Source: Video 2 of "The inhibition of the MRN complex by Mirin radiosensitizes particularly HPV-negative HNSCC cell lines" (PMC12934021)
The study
The authors treat head and neck squamous cell carcinoma lines, HPV-positive and HPV-negative, and healthy skin fibroblasts with Mirin, a small-molecule inhibitor of the MRN DNA-repair complex, alone or with ionizing radiation, and compare responses in several functional assays.

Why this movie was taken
It is the representative scratch assay for Detroit 562, an HPV-negative line. Cells were seeded on both sides of a two-well silicone insert, and removing the insert leaves a gap. Four wells are shown together: the upper two without Mirin (DMSO vehicle control and 2 Gy radiation), the lower two with 30 µM Mirin (alone and with 2 Gy given three hours after Mirin). The paper does not say which is left or right in each row. Images are greyscale, without fluorescent markers, from a live-cell imaging microscope, one per hour. The printed clock runs from 0:01:00 to 1:21:00, apparently days:hours:minutes (1 to 45 h); its zero point is not stated. No scale bar.

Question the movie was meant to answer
How do the cells and the gap between them change over time in each of the four conditions?

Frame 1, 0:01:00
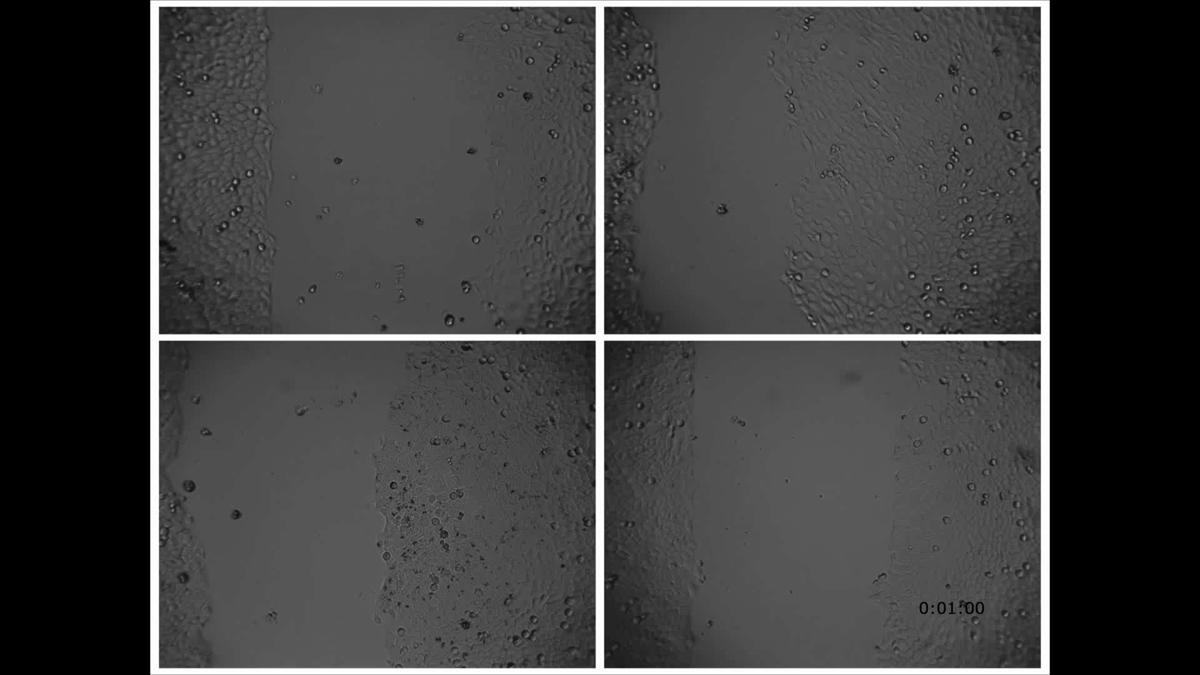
Detroit 562 pharyngeal carcinoma cells grow as cohesive epithelial sheets, here two per well facing each other across cell-free substrate left by the insert. In such sheets, edge cells freed from contact normally push out actin-driven lamellipodia and pull on followers through cell-cell junctions, while division behind them supplies more cells. Over about 44 h both can close a gap. The experiment tests what happens when DNA-break handling is compromised: 2 Gy causes double-strand breaks, and Mirin inhibits the MRE11 nuclease and MRN-dependent ATM activation. Unrepaired damage could arrest or kill cells, and so affect closure without touching the migration machinery itself.

At this point all four gaps are open, and several margins still keep the straight line of the insert wall. The sheets are mostly confluent cobblestone, so no gross loss of the monolayer is visible in either Mirin well. Round cells on the sheets could be mitotic, dying or unattached; one frame cannot tell. One Mirin well (lower left) already carries many rounded cells and dark granules near one margin, possibly death or leftover seeding debris, although edge cells there extend thin, flat fronts. One Mirin-free well (upper right) starts with a narrower gap and elongated, loosely packed cells at one margin, so closure must be judged against each well's own start.

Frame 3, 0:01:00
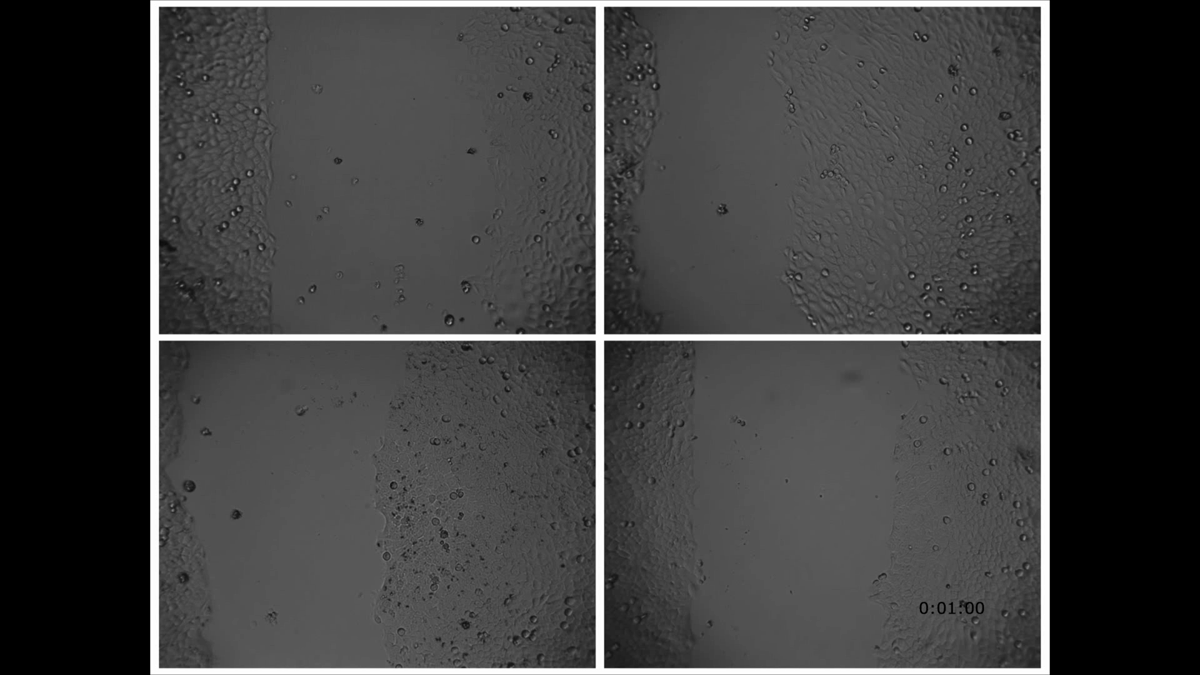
The cells have not visibly changed in any of the four wells. The printed clock still reads 0:01:00, and every margin, rounded cell and loose clump sits where it was, so this is most likely the same hourly image held on screen rather than new biological time. In a truly later image, loose cells in the gap would probably have drifted and edge lamellipodia would have changed shape.

The stillness therefore says nothing about whether Mirin or radiation slows these sheets, and it cannot yet sort the rounded cells into mitotic, dying or unattached. Cells in mitosis should flatten again as two daughters within an hour or a few, whereas dying cells should stay round, fragment or detach. The next hourly images can test that, with this one as each well's starting point.

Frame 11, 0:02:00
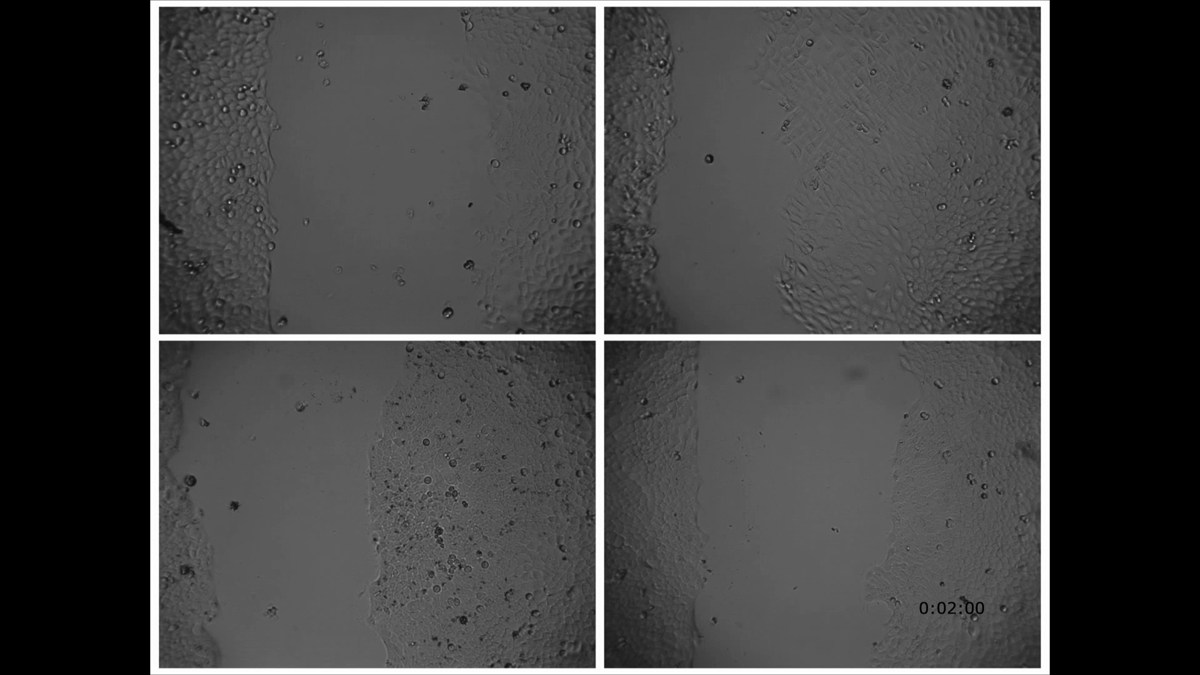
The sheets have begun to spread into the gaps, unevenly. Advance is clearest in the Mirin-free well that started narrowest (upper right): both margins move inward, and cells on the looser side lie flatter and point into the gap. Lower-left Mirin cells also move, their scalloped edge filling into a smoother, thin front slightly beyond its old position, while loose cells in the gap barely shift. So Mirin has not abolished early protrusion there. The other two wells gain little along most of their margins. One hour probably reports mainly actin-driven spreading of edge cells, too soon for proliferation to contribute much.

Fewer round cells sit on the sheets in the upper-right and lower-right wells. Loose cells in the upper-left gap have changed places, so drift or detachment can explain some losses, and division or reattachment others. The lower-left sheet keeps its many round cells and granules, which fits dying cells or adherent debris but does not prove drug toxicity.

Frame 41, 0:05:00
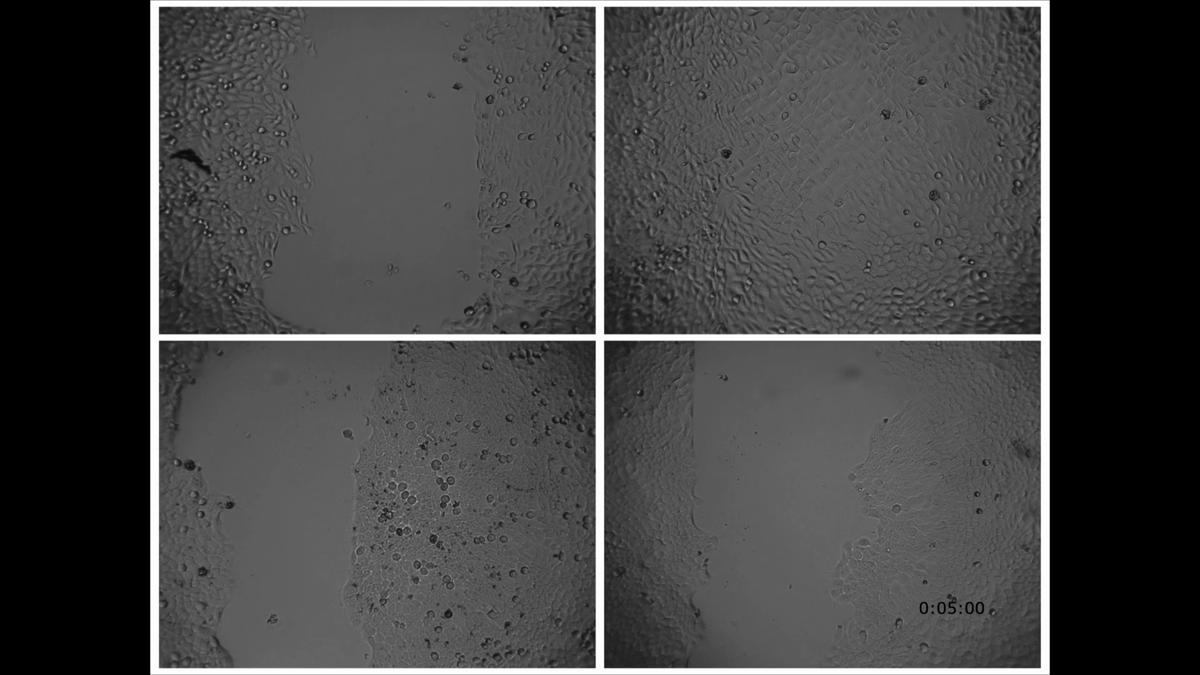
Collective migration now dominates, and the first gap has closed. In the upper-right Mirin-free well, the loosely packed sheet advances faster than its dense partner. By 0:04:00 only a narrow strip is left, and by 0:05:00 the two sheets meet. Three hours points mainly to spreading and crawling, aided by that well's narrow start. The other Mirin-free well is still open, so closure cannot yet be credited to the absence of drug. There, elongated edge cells loosen and fan out from part of one margin, while the opposite margin barely advances.

Both sheets in the lower-left Mirin well keep advancing, the rounded-cell side behind a continuous thin front. In the lower-right well, one sheet sends out broad, multicellular tongues, probably led by stronger-pulling edge cells, while much of the other still holds the insert's straight line. Mirin therefore leaves collective movement working so far. Large round cells, some paired, now cluster on the lower-left sheet; mitotic rounding or delay and dying cells both remain possible.

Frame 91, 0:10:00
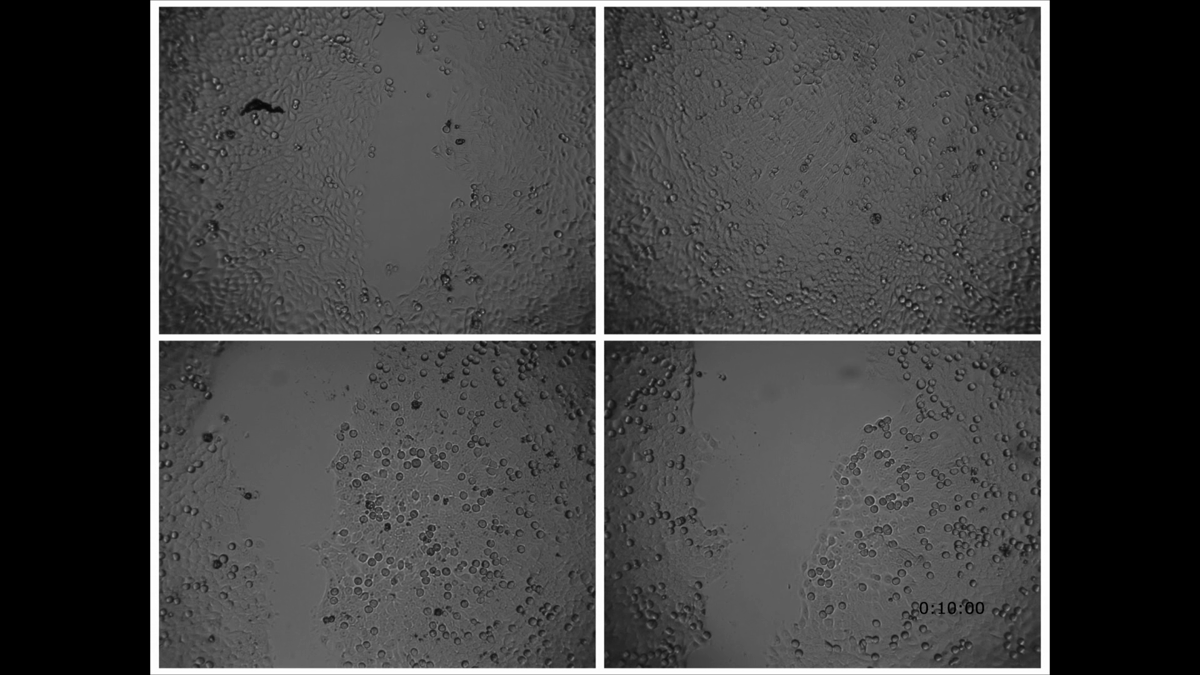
Cells across both Mirin wells are leaving the flat state and staying round. Rounding builds hour by hour from about 0:06:00. The lower-right sheets, almost free of round cells at 0:05:00, now carry more than two hundred, so seeding debris cannot explain most of them. Their smooth, similar outlines and steady build-up fit cells entering mitosis and failing to exit, but early death or loss of adhesion could look alike. As only one of these wells was irradiated, radiation is not required.

Migration continues there, but slowly: the lower-left gap narrows, and the lower-right tongues merge into an oblique front, while much of the opposite margin barely moves.

The still-open Mirin-free well loses more than two-thirds of its remaining width in the same five hours. A dark flake rides forward with its faster sheet, so followers probably move along with the leading cells. In the closed well, elongated cells pack into cobblestone. Round cells, many paired, multiply there too, but ease after about 0:08:00. Mitotic entry is thus probably common to both treatments, and what sets the Mirin cells apart is that round cells keep accumulating.

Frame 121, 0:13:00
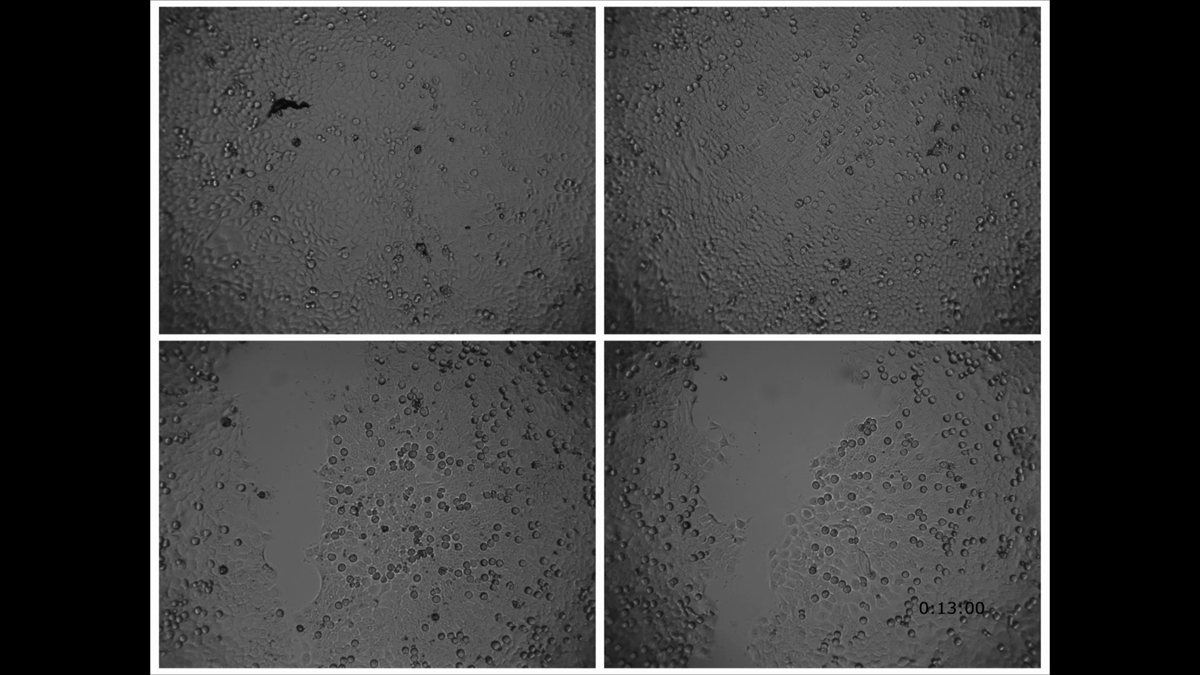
Contact between the sheets has now ended directed migration in the second Mirin-free well. Its faster sheet keeps crossing the gap, leaving a narrow strip at 0:11:00, and the two fronts meet by 0:12:00. An hour later many elongated cells look more polygonal, as epithelial cells usually do once lost contacts re-form. Both Mirin-free wells have therefore closed by about 12 h. One of them received 2 Gy, so that dose alone did not prevent closure.

The Mirin sheets still crawl. In the lower-left well, cells from opposite sides appear to join near the lower end, leaving a rounded bay above. In the lower-right well, flat, broad edge cells push past the rounded ones, and the once-straight opposite margin sends out small groups. Flat cells thus supply the traction, while rounded neighbours probably contribute little.

Rounded cells remain abundant in both wells without an obvious wave of daughter pairs. That fits prolonged mitosis, but hourly images cannot exclude turnover or early death.

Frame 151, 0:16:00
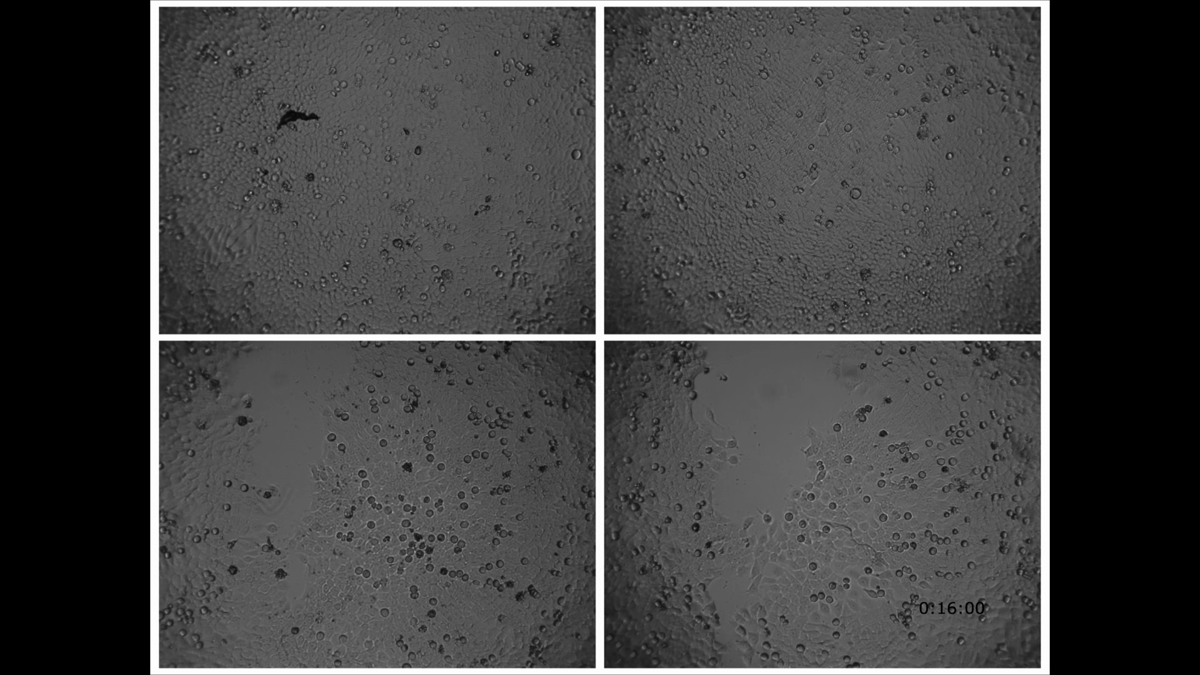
Many rounded Mirin-treated cells are leaving the round state. Round cells thin out hour by hour on both sheets behind the gaps, most clearly in the middle of the lower-left well, while more flat, angular or elongated cells show between them. This weakens my earlier suggestion that they were failing to exit mitosis: a delayed cohort re-spreading, by division or by slippage without division, now fits better. Detachment could also remove some. The few dark, irregular bodies that appear on both sheets are probably dying cells, so the fates may be mixed.

Re-spread cells would restore traction, and the fronts do advance. In the lower-left well, cells now meet across the mouth of the rounded bay, leaving a small pocket of bare substrate in the join, though the upper gap barely narrows. In the lower-right well, the sheets make their first contact by 0:15:00: the elongated edge cells reach the small groups that had crept out from the once-straight margin. This bridge at mid-height leaves a pocket below it and a wide bay above.

In the Mirin-free wells, cells pack into finer cobblestone, as expected once closure lets junctions mature and crowding build.

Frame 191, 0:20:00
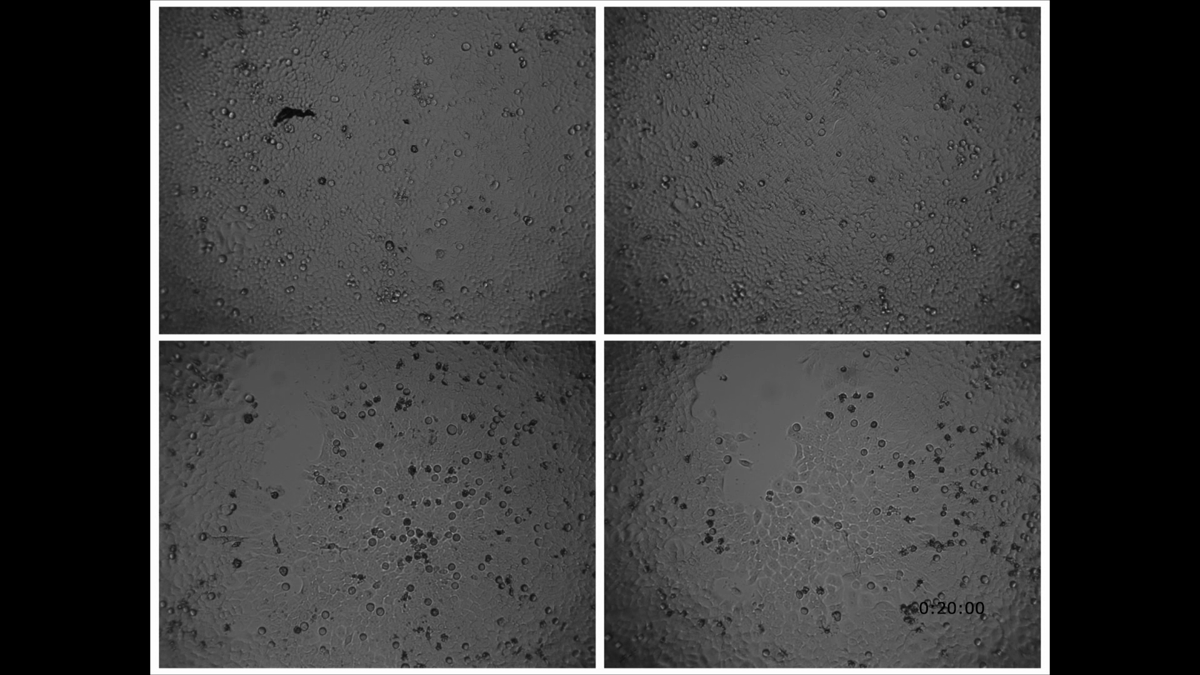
Some rounded Mirin-treated cells now appear to be dying while their flat neighbours carry on closing the gap. On both Mirin sheets, more of the remaining round cells turn dark and ragged, often in clusters, suggesting blebbing or fragmentation, probably apoptosis. This strengthens the mixed-fate reading: some cells re-spread while others die, perhaps during or after a delayed mitosis. Death is not confined to Mirin: in the upper-right well, a cell that stays round for hours becomes dark and ragged by 0:20:00.

In the lower-right well, the pocket below the first bridge closes, so the sheets are now joined across the lower half, and the join zips upward, leaving an upper bay containing a few scouting cells. Behind the join, elongated cells become broad cobblestone, much larger than cells in the Mirin-free sheets. Spreading at low density could explain that size, as could slippage without division. The lower-left upper gap narrows mainly near its lower end.

The closed Mirin-free sheets remain intact and densely packed.

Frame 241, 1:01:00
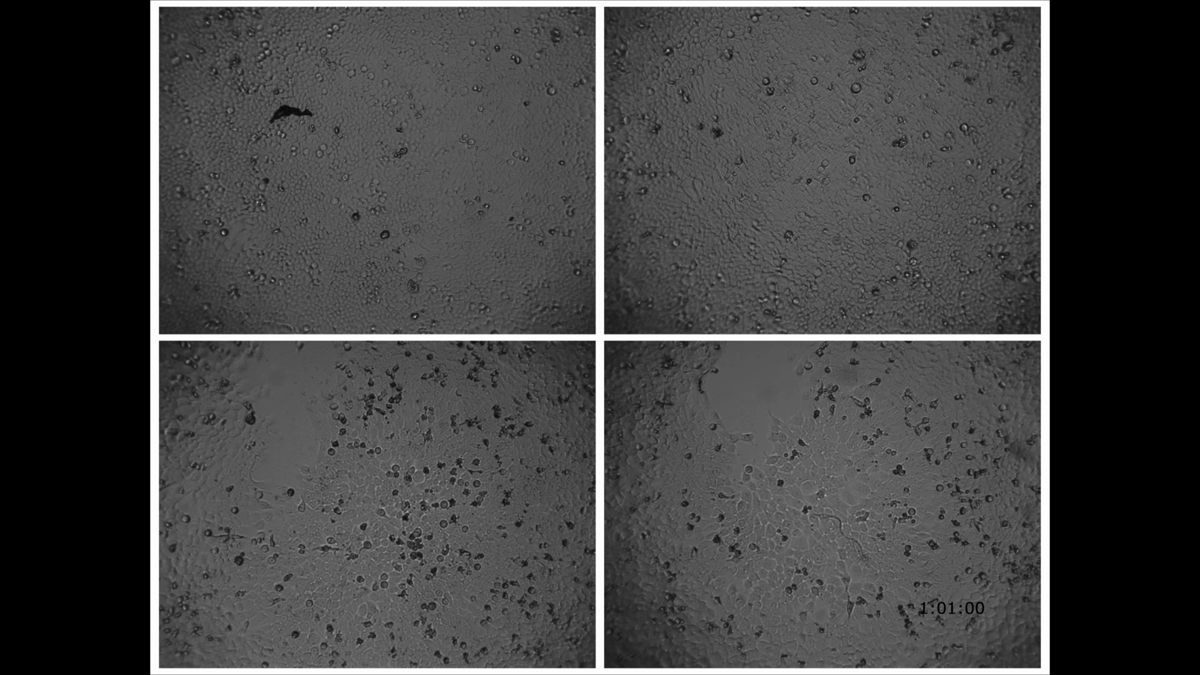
Cell death is now overtaking recovery in both Mirin wells. On the lower-left sheet, many cells that were smooth and round at 0:20:00 darken and turn ragged over the five hours, and a growing cluster forms beside the upper gap. Lower-right cells do the same, several becoming shrunken and angular. This slow, unsynchronised loss fits apoptosis following delayed or failed mitosis with unrepaired breaks, though direct drug toxicity could look similar.

The surviving flat cells still migrate. In the lower-right well the join keeps zipping upward, so the bay loses much of its depth as broad cells fill it from below. Those cells remain very large, which suggests that spreading, more than new cells, covers the substrate. The lower-left upper gap gains little: thin fronts persist but hardly advance. Radiation, cell loss or local geometry could explain this difference.

In the upper-left well, the flake that once rode forward now barely moves, so the closed sheet has largely stopped net migration, as crowded epithelia usually do.

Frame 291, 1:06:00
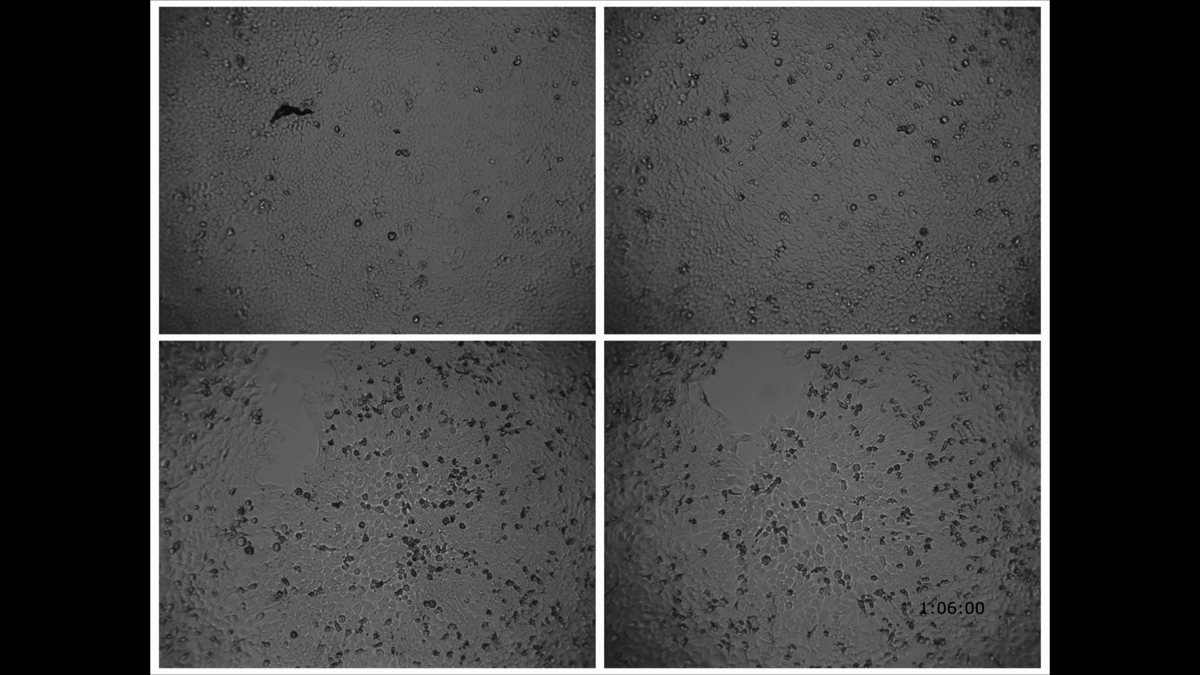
Death is now reaching the broad cells that closed most of the lower-right Mirin gap. This repaired region was mostly flat at 1:01:00; over five hours, dark, ragged bodies multiply there, often in clusters, with a few smooth round cells among them. Some flat cells have probably rounded and died, perhaps after delayed mitosis with unrepaired breaks, though loose dead cells drifting in could add to the count. No obvious holes open, so surviving neighbours probably stay spread and joined beneath or around the dying cells.

The zipping seen earlier has nearly stalled, since the base of the lower-right bay hardly moves. Closure there shifts to bridging: scouting cells from one margin and edge cells from the other reach toward each other across the bay just above its base, almost cutting off a small pocket. One side of the bay forms a thin, smooth, concave edge, possibly under tension. The lower-left upper gap narrows only slightly. Loss of traction-producing cells could explain both slowdowns, as could direct drug effects.

The Mirin-free sheets remain closed. Round cells thin out in the upper-left well but stay common in the upper-right; division, death or the 2 Gy dose could underlie that difference.

